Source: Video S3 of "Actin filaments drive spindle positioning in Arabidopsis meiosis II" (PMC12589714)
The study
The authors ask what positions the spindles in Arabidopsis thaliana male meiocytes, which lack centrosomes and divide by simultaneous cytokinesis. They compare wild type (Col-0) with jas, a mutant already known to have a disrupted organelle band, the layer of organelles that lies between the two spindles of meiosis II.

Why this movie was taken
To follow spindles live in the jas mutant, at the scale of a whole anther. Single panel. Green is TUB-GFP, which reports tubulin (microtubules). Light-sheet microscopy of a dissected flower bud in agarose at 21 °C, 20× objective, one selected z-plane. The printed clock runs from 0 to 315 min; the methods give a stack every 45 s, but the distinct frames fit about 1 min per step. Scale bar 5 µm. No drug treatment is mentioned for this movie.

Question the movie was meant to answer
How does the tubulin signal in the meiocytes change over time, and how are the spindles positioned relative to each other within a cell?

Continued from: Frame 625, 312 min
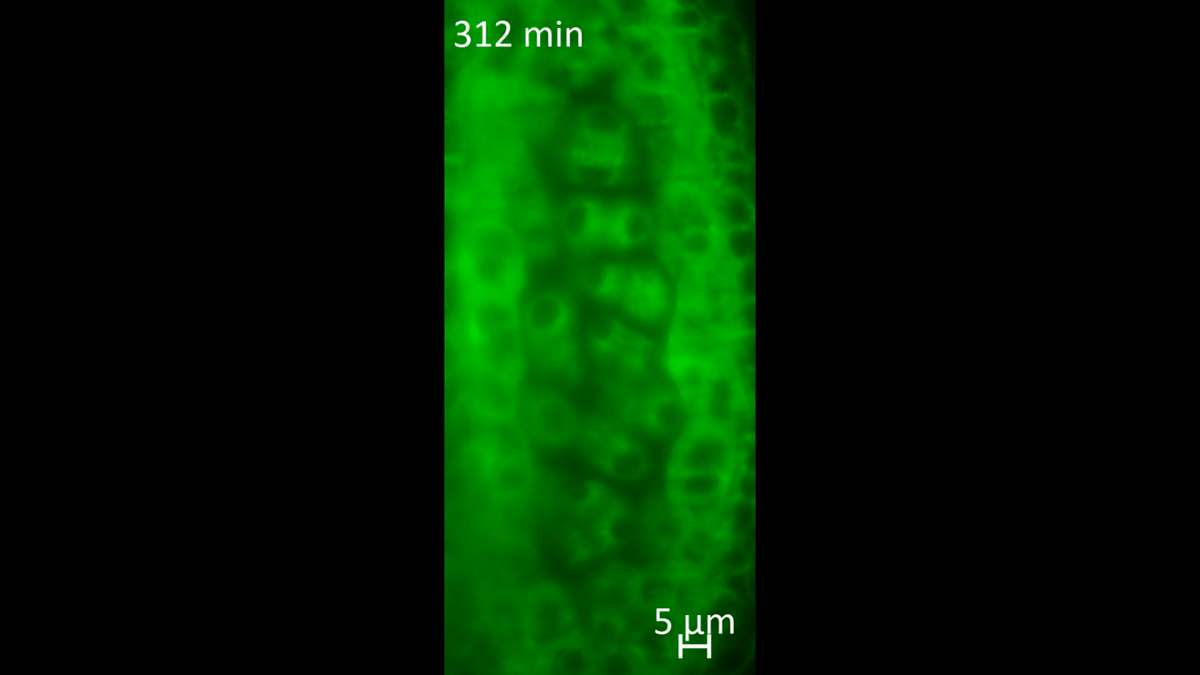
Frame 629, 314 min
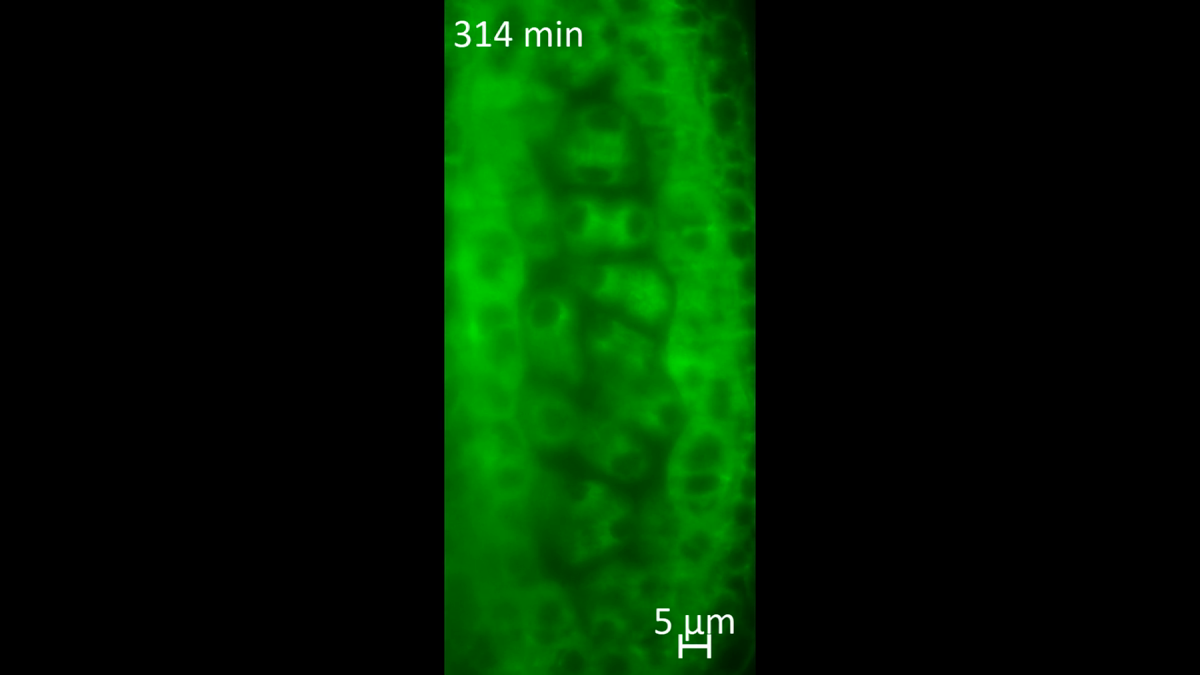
The meiocytes did not visibly advance in these two minutes: the upper two still hold two nuclei each in undivided cytoplasm, joined by a dense microtubule array. In the second cell, TUB-GFP keeps its hourglass-like form, about 5.5 µm wide at the waist. The waist that narrowed over the previous 20 min is therefore holding for the moment, and whether it is ingrowth or bundling still cannot be told.

Fine texture in the topmost cell's array and the oblique bundles of the right middle cell look softer, while the arrays keep their extent and brightness. This is more likely an imaging effect than microtubule disassembly.

The recording is nearly over and no partition has formed, so cytokinesis and the final number of products remain unseen. The two-nucleus outcome in the upper cells still rests on watching their paired spindles merge and then divide once, within a single plane and without a DNA marker.

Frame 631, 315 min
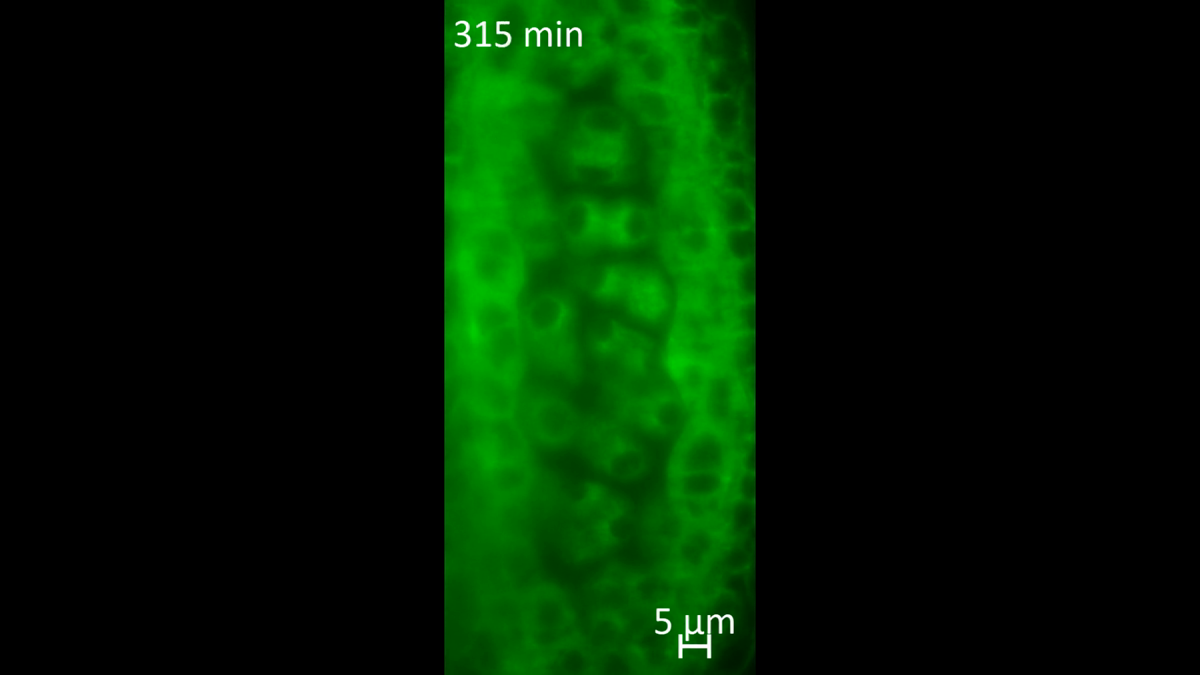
The meiocytes did not visibly advance in this last minute, and the recording ends with them still between telophase II and cytokinesis. In the second cell, the hourglass of TUB-GFP between the two nuclei keeps its width, so opposing microtubules still span the middle and no wall has cut through. The whole field, tapetum included, dims by about 6% in this frame, so this is a change in illumination or display and not a loss of microtubules.

Over the whole movie, second-division spindles came together after bipolarising: two pairs apparently merged and divided once, two others (the lowest V pair and the left middle pair) apparently joined at a pole, and a further pair drew into one mass, while the right middle cell's spindles stayed separate. This variability fits lost spacing by the organelle band in jas, though the band, DNA and final cell products were never seen.

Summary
Arabidopsis male meiocytes build spindles without centrosomes, from microtubules gathered around each nucleus. In this lobe, TUB-GFP sharpened into perinuclear rims by 40 min. Nuclear envelopes began to break down at 50 to 53 min, and bipolar first-division spindles formed by about 61 min. In the upper cells these compacted and nearly doubled their tubulin at 72 to 78 min, probably at anaphase I onset, then left a dense midzone array. By 96 min two nuclei were re-forming in one undivided cytoplasm.

After a short interkinesis, each nucleus assembled its own array from about 131 min, and spindles were bipolar by about 140 to 146 min. In the upper two cells, sister spindles touched, apparently merged and contracted into one array by 152 to 157 min, which split once at 158 to 162 min. Two tubulin-free nuclei appeared in each by about 178 min and stayed apart, linked by arrays that tightened late. In the second cell this array narrowed at its middle from about 7.5 to 5.5 µm after 292 min, but no partition had formed by 315 min. The tapetum's TUB-GFP hardly changed while the meiocytes' arrays were remodelled.

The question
The movie answers this well for one plane. Tubulin passes from perinuclear rim to spindle to midzone array twice, then into arrays joining the nuclei (0, 78, 157, 240 and 315 min). Second-division spindles hold no fixed relative position. Two pairs appear to merge (142 to 157 min). The lowest V pair and the left middle pair seem to join at one pole during anaphase (161 to 165 min). Another pair draws into one mass (158 to 161 min), while the right middle cell's spindles stay about 10 µm apart and divide separately. The merged array in the second cell holds about as much TUB-GFP as its two spindles together, and single splits and two-nucleus cells follow, so true merging is likely. The zoomed wild-type cell kept its spindle centres about 10 to 11 µm apart from 142 to 166 min, whereas the second cell's here were 8 µm apart at 137, 7 at 146 and joined at 148. The topmost cell is the one in the authors' zoomed jas movie, so the genotype is jas. Earlier work links the loss of the organelle band in jas to spindle poles lying close together (PMC5853252). Here the band and DNA are unlabelled and one plane can hide spindles.

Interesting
1. Envelope breakdown began at the top of the column and reached the bottom within about 3 min, and the upper cells also led anaphase I by about 2 min and division II. A signal shared through cytoplasmic channels, or a slight age gradient, could cause this. I am confident of the order in this plane but not of the cause. Many lobes could be timed in three dimensions, and single cells laser-ablated to see whether the order breaks.

2. Sister spindles were already bipolar when their axes swung and their inner ends met; the second cell's joined array then shortened from about 11 to 8 µm within minutes, whereas pairs that met only near anaphase joined at a pole. The time of contact may therefore decide between whole merging and a shared pole. Crosslinking motors may capture and refocus neighbouring poles. I am moderately sure of the sequence. Combining jas with kinesin-14 or kinesin-5 mutants, with DNA and pole markers, would test it.

3. The two-nucleus cells stayed undivided for over two hours after nuclei re-formed, while their linking arrays tightened. The wild-type anther movie also shows no clear partition by 319 min, after a similarly timed second division, so the wait is not specific to jas or to fused nuclei. It may be the normal pace or slowed in both by imaging. Longer wild-type and jas movies with a membrane or callose marker and varied light dose would distinguish these.

